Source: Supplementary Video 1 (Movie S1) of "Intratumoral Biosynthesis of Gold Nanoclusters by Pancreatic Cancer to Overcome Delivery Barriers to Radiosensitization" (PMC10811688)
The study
The authors give ionic gold (Au3+, from chloroauric acid) instead of premade gold particles to cultured human pancreatic cells and to mouse tumour xenografts. They test whether gold particles form from it, and what that does to the response to X-rays.

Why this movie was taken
To follow living PANC1 pancreatic cancer cells over time during gold treatment (0.20 mM chloroauric acid in full medium, according to the matching plot) under normal culture conditions. Single panel, laser scanning confocal. Red is the gold nanocluster channel (561 nm excitation, 610 ± 20 nm emission); small fluorescent gold clusters, if present, would glow here. No dye is used for this channel. Cells were also given a nuclear GFP marker to locate nuclei at the start, but no green is seen in the two frames checked. One image every 10 min for about 20 h; date and clock time are printed at lower left. Scale not stated. Whether the first frame is exactly the time of gold addition is not stated.

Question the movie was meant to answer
Does red fluorescence change during incubation with gold ions and, if so, when, where inside or outside the cells, and does its distribution change with time?

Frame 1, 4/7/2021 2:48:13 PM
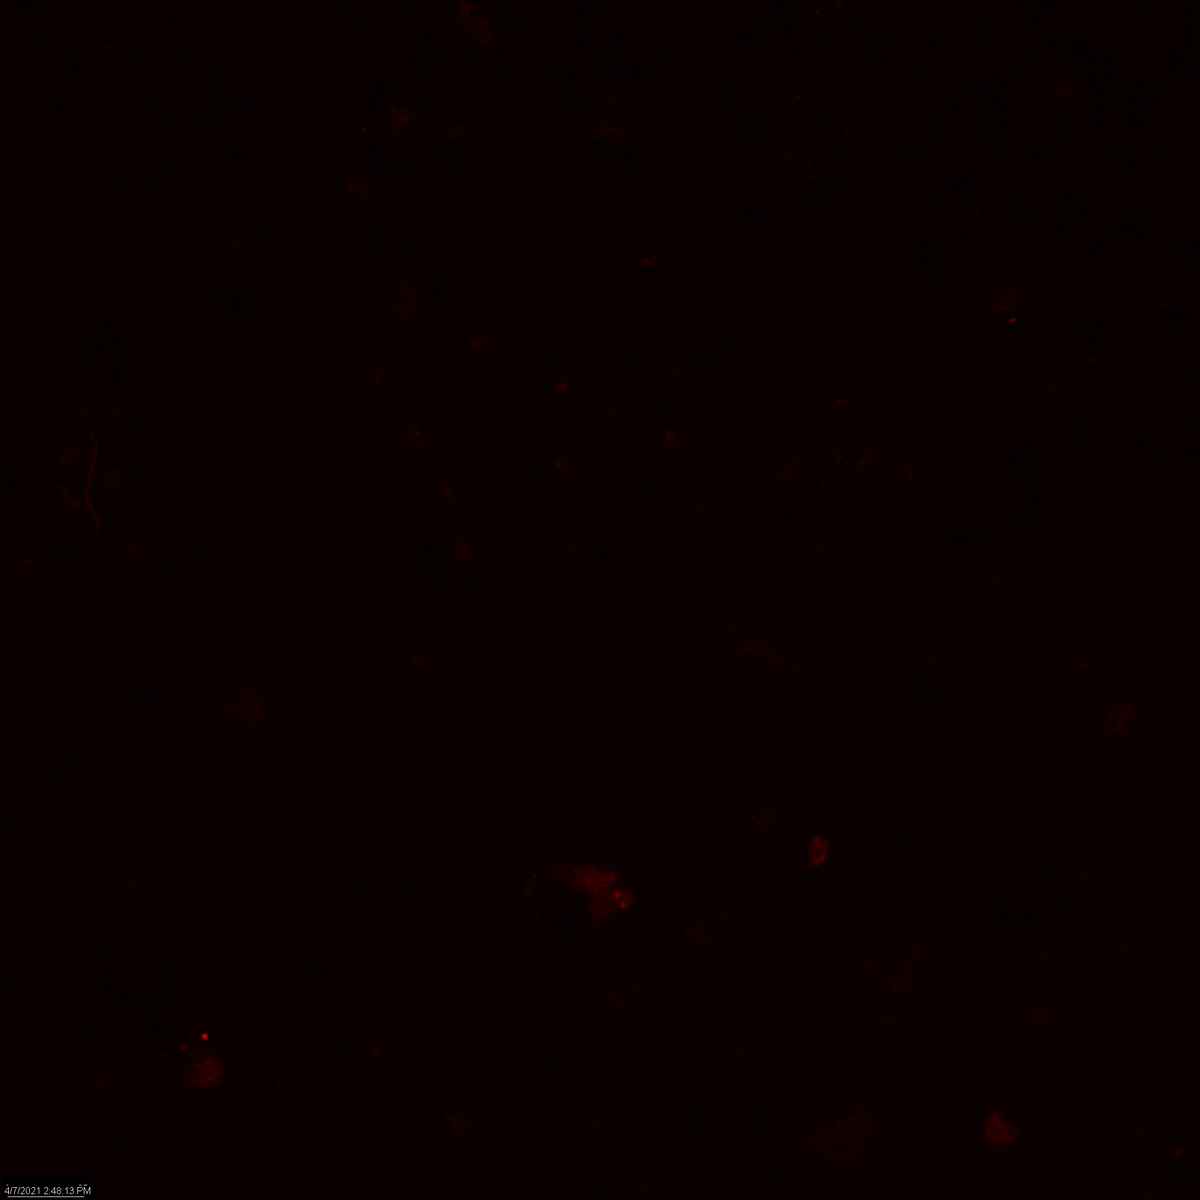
PANC1 cells are adherent pancreatic ductal carcinoma cells that take up medium proteins by endocytosis and, as KRAS-mutant cells, probably by macropinocytosis, delivering them to lysosomes. They also maintain a reducing interior rich in glutathione and protein thiols. In other systems, proteins and thiols bind Au3+, reduce it through Au(I) towards Au(0), and can hold a few atoms together as a fluorescent cluster. Serum proteins in full medium could do this outside the cells too, so the experiment asks whether clusters form, when, and on which side of the membrane.

At this point the cells show almost no gold-cluster signal: the recorded field is nearly black. Tenfold brightening reveals a weak, diffuse background, with slightly darker patches that are probably cells excluding fluorescent medium. Some of these patches contain small puncta, which could be autofluorescent lysosomes or lipofuscin, flavins, or the first gold if exposure has already begun. The few brighter compact bodies are probably dying cells or debris, and the thin thread is probably a fibre; none is evidence of cluster formation. Nuclear GFP is not visible, so I can't place the puncta relative to nuclei. This is a low-signal starting state, but not a proven gold-free baseline.

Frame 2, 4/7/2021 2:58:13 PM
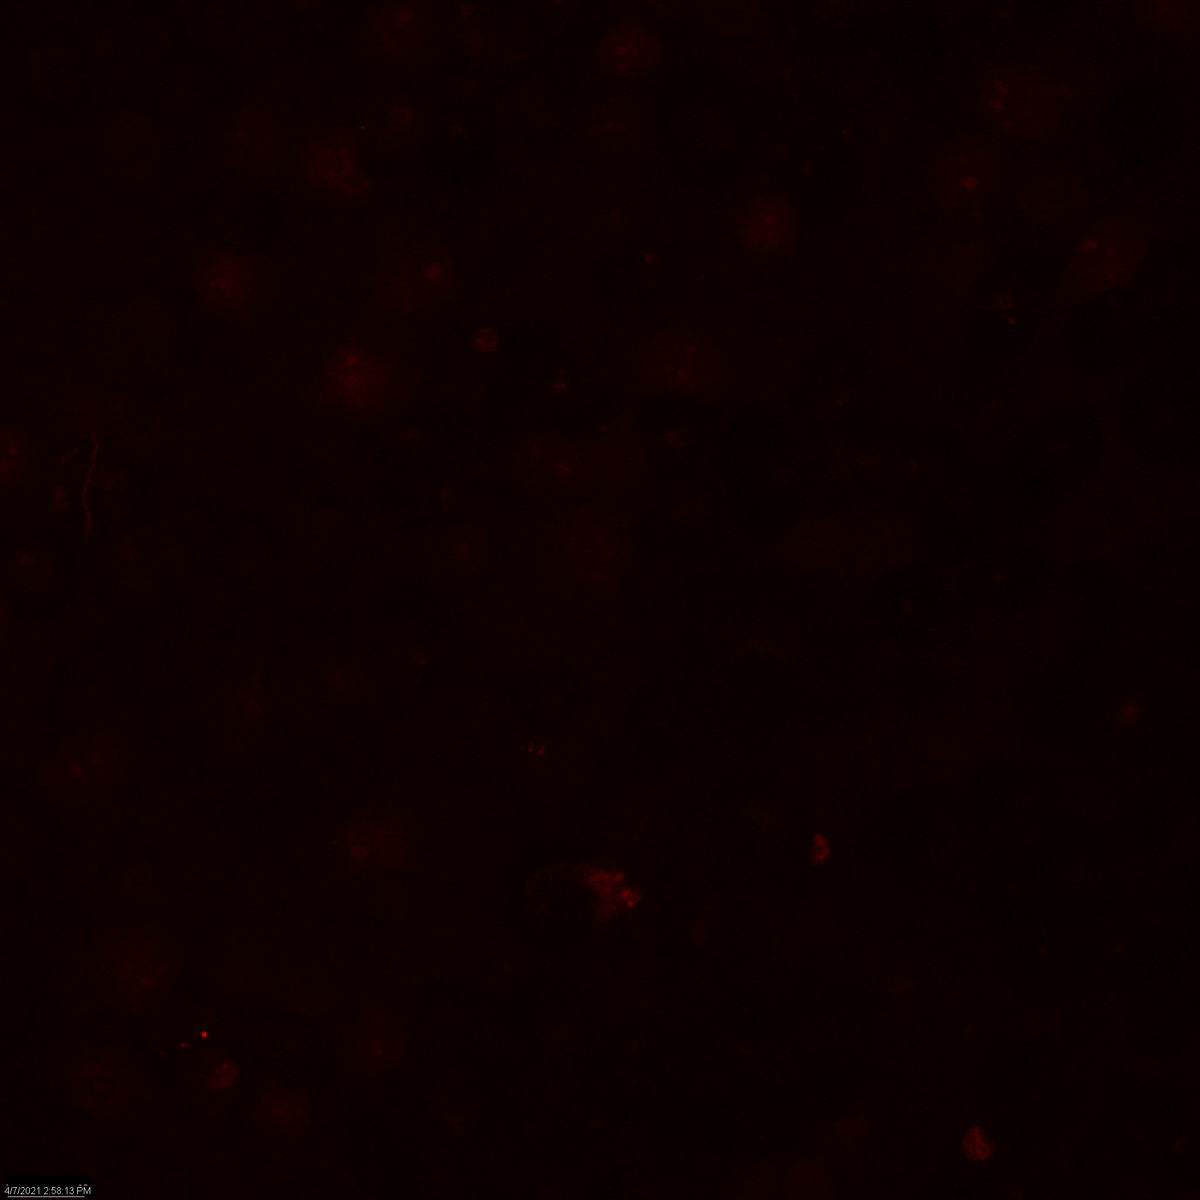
A subset of PANC1 cells has gained a weak, diffuse signal within ten minutes, the first change consistent with gold clusters forming inside cells. Broad, rounded glows, many with one or a few brighter foci, now stand out where there was little before. Other cells stay darker than the medium, which itself barely changes, and the fibre and debris do not brighten comparably, so a general gain change is unlikely.

Endocytosis alone would be expected to give puncta first. A diffuse fill this fast suggests that gold species crossed the membrane and met protein thiols and glutathione throughout the interior, probably earliest in cells with leakier membranes or more reactive thiols. The rounded shape and inner foci could mean nuclei with nucleoli, but rounded whole cells with perinuclear vesicles would look similar, and no GFP settles it. A focus shift or stress-induced autofluorescence could also contribute, so the rise needs to persist.

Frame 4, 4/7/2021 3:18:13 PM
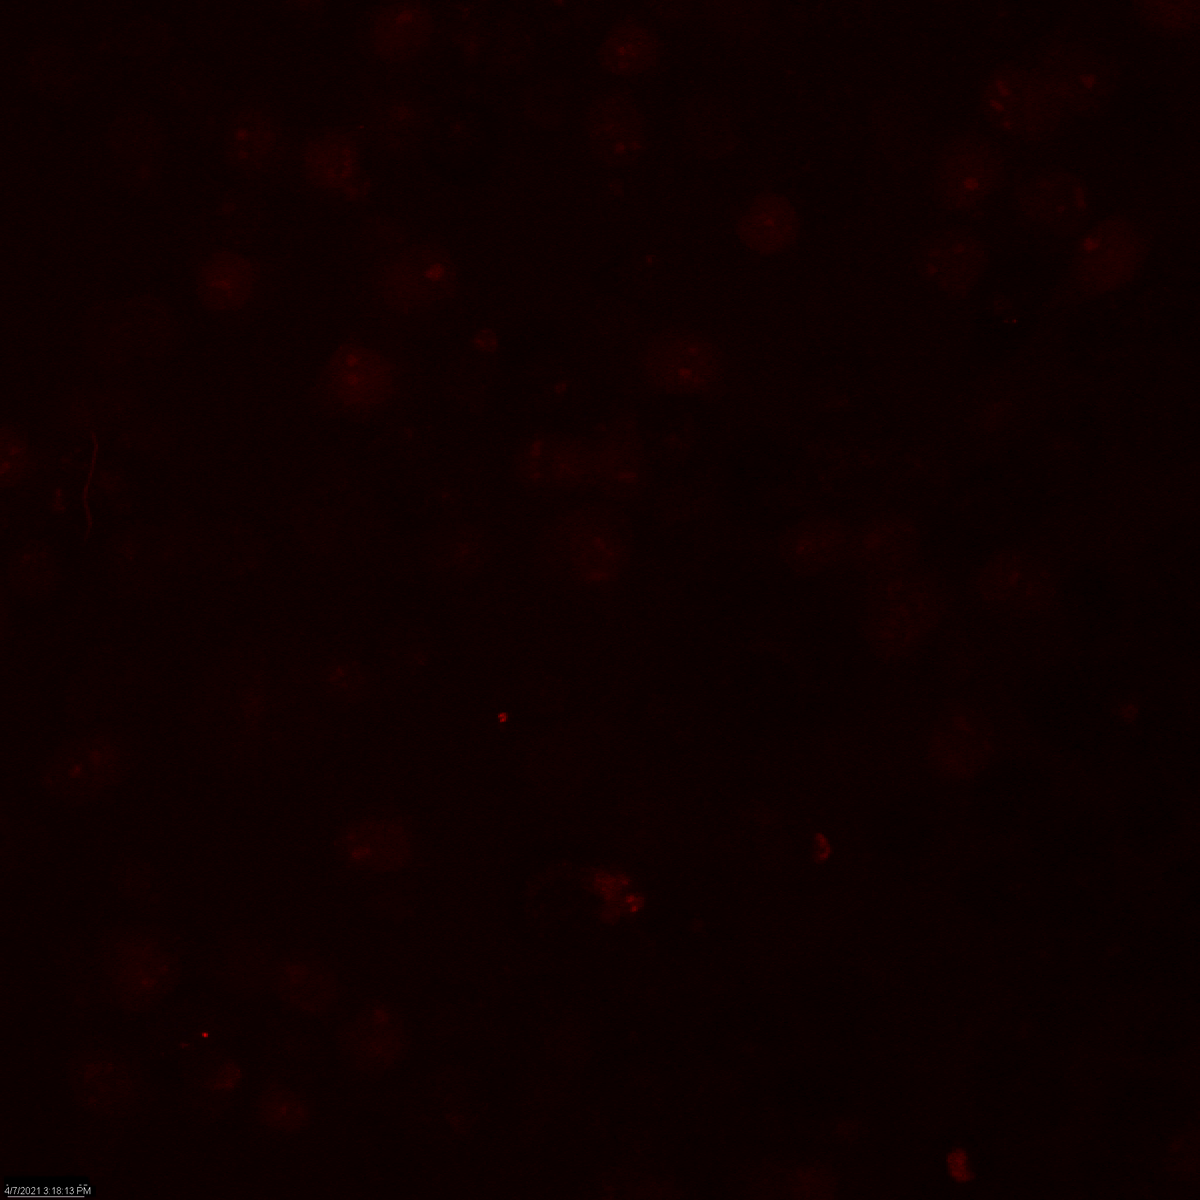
The gold-consistent signal has persisted and spread to more PANC1 cells, so an intracellular reaction, probably thiol-bound gold becoming fluorescent clusters, now looks more likely than a brief focus shift. Each cell seems to switch on its own schedule: some that were darker than the medium at 2:58 glow by 3:08 and sharpen by 3:18, while cells already lit gain more modestly and many toward the lower right stay dark. That stagger could reflect how soon each membrane lets gold in, or how much glutathione must be consumed before clusters form. The medium barely changes, so clusters accumulating outside cannot explain the rise.

The distribution is clearer too. Many cells show a rounded glow with one to a few compact foci, some inside a fainter surround. That favours nuclei with protein- and RNA-dense nucleoli over scattered endosomes, though perinuclear vesicles remain possible without GFP. Nuclear filling could also mean injured, permeable cells, and stress autofluorescence is not excluded.

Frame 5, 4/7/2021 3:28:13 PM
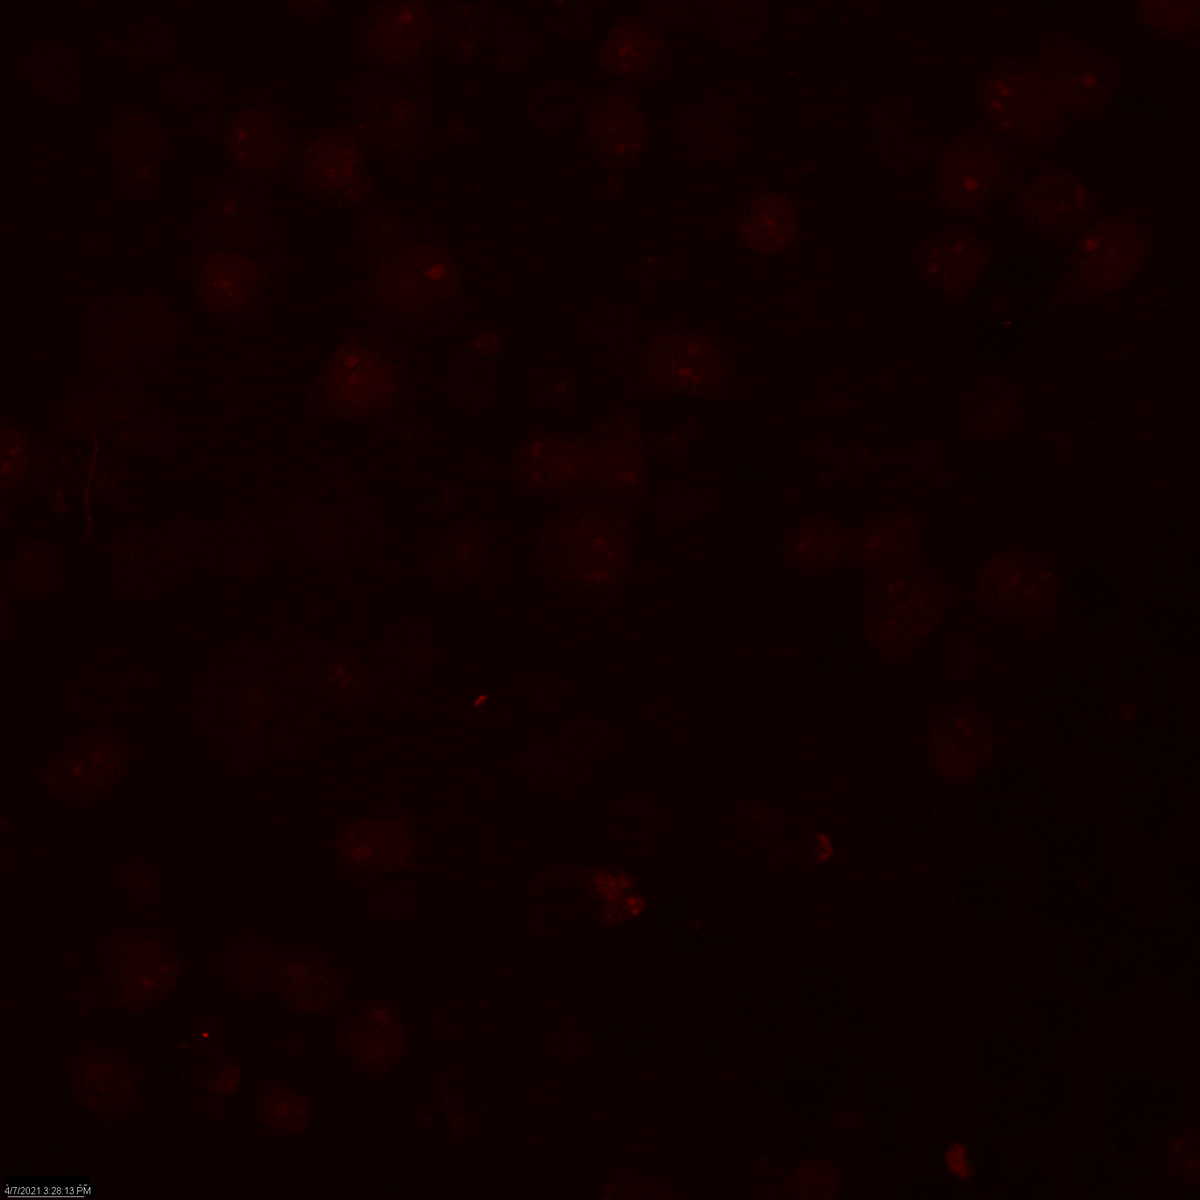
The PANC1 cells keep gaining signal and keep joining in, as expected if gold clusters are building up on proteins inside them while gold still reaches new cells. This ten-minute step is no smaller than the last one: cells already lit at 2:58 gain nearly a fifth, those that lit after them gain about a third, and about eight more cross into clear visibility, while the medium hardly changes. Filling and recruitment therefore run together, and many of the cells that were darker than the medium have closed that gap; the lower right stays mostly dark.

The foci are also informative: the same single or paired spots keep their number and spacing within each glow. Endosomes and lysosomes usually shift or regroup over ten minutes, so this stability modestly favours nucleoli, whose dense protein could bind more gold. Slow perinuclear vesicles, or transport stalled in stressed cells, could look the same, and the steady foci do not show whether these cells are healthy.

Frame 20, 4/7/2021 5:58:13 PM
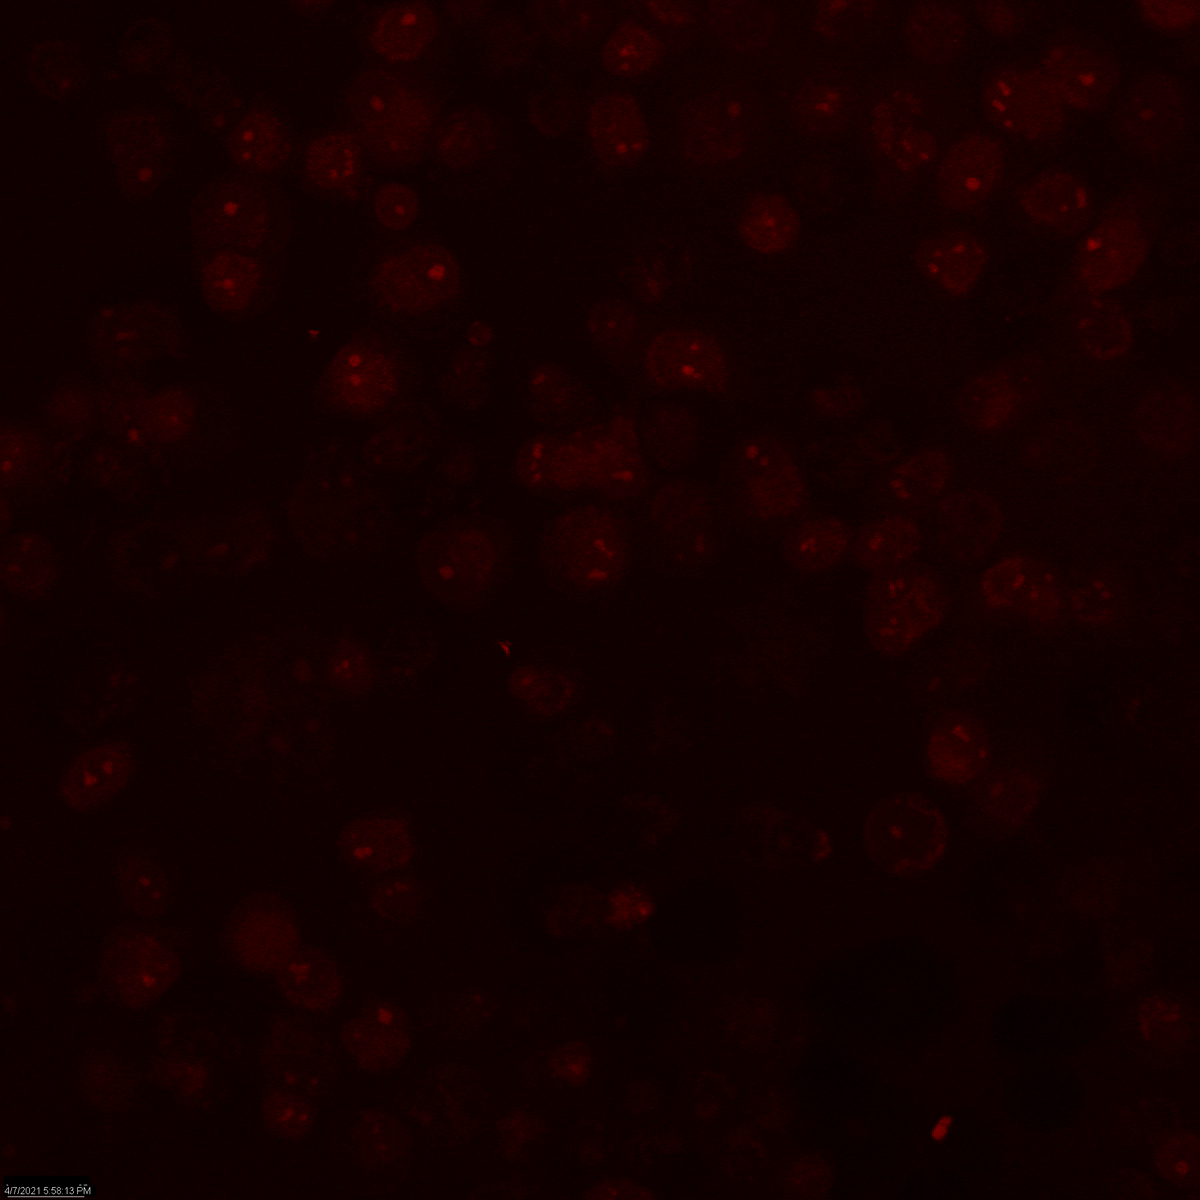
The PANC1 cells keep accumulating gold-consistent signal while the medium rises only slightly, so cluster formation still appears to be mainly intracellular. Over these two and a half hours the signal above the medium nearly triples on average, and visibly lit bodies roughly double, with recruitment spread across the whole interval. The granular body near the centre and the compact fragment beside it do not brighten, which argues against a gain change. The late cells may have admitted gold more slowly or had more thiol to consume first.

A few cells do the opposite. Toward the lower right, several smooth cells, some very large, become sharper dark shapes, well below the surrounding medium. They exclude the weakly fluorescent medium and form almost no signal, so their membranes are probably still intact or their gold is kept non-fluorescent.

Well-tracked cells keep their one to a few foci in nearly the same arrangement, which strengthens the nucleolar reading; in some a fainter halo, probably cytoplasm, surrounds the nucleus-like body. A few others show a brighter rim around a single focus.

Most cells hardly move, but one round, evenly glowing cell toward the lower left shifts by about half its width as it brightens. I see no clear division. Gold binding to protein thiols may be arresting or killing cells, but stillness alone cannot show that.

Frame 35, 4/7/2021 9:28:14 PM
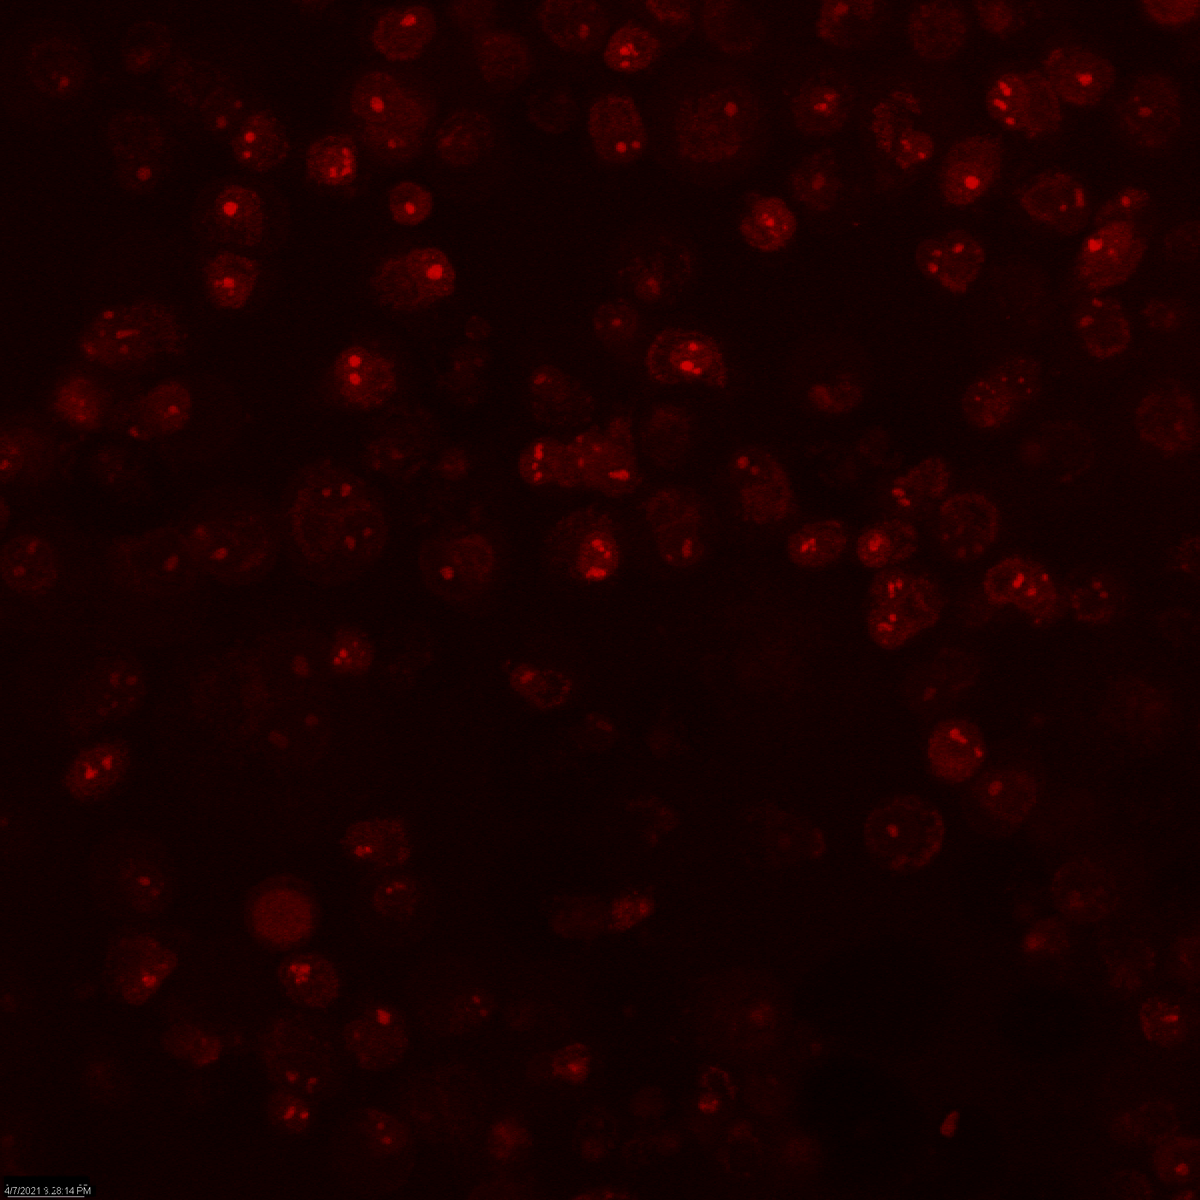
The PANC1 cells now concentrate the gold-consistent signal in their compact foci, as expected if protein-dense sites, probably nucleoli, bind and cluster gold better than the surrounding nucleoplasm. The fixed spots gain contrast over the diffuse glow while keeping their arrangement, though a focus shift could add sharpness. Signal above the medium almost doubles, rising fastest in the middle of the interval and slowing near its end, which could mean that available gold or binding sites are becoming limiting. A few more dim cells emerge while the medium barely changes and some debris fades, so a gain change does not explain this.

The large dark cells toward the lower right stay well below the medium, even though lit cells surround them. Gold is therefore present there, and these cells are still keeping it out or non-fluorescent; a smaller dark neighbour has already risen to medium level.

Cells also differ in where the signal goes. One resolves into scattered small puncta beside larger foci, so vesicles may contribute there. The round cell toward the lower left shifts by another half-width until about 7:30, then stops; it fills evenly, with a thin paler rim around its core and no foci. It may be dying and permeable with its nucleolus lost, although arrested mitosis could look similar. The other cells barely move, which fits stress but does not prove death.

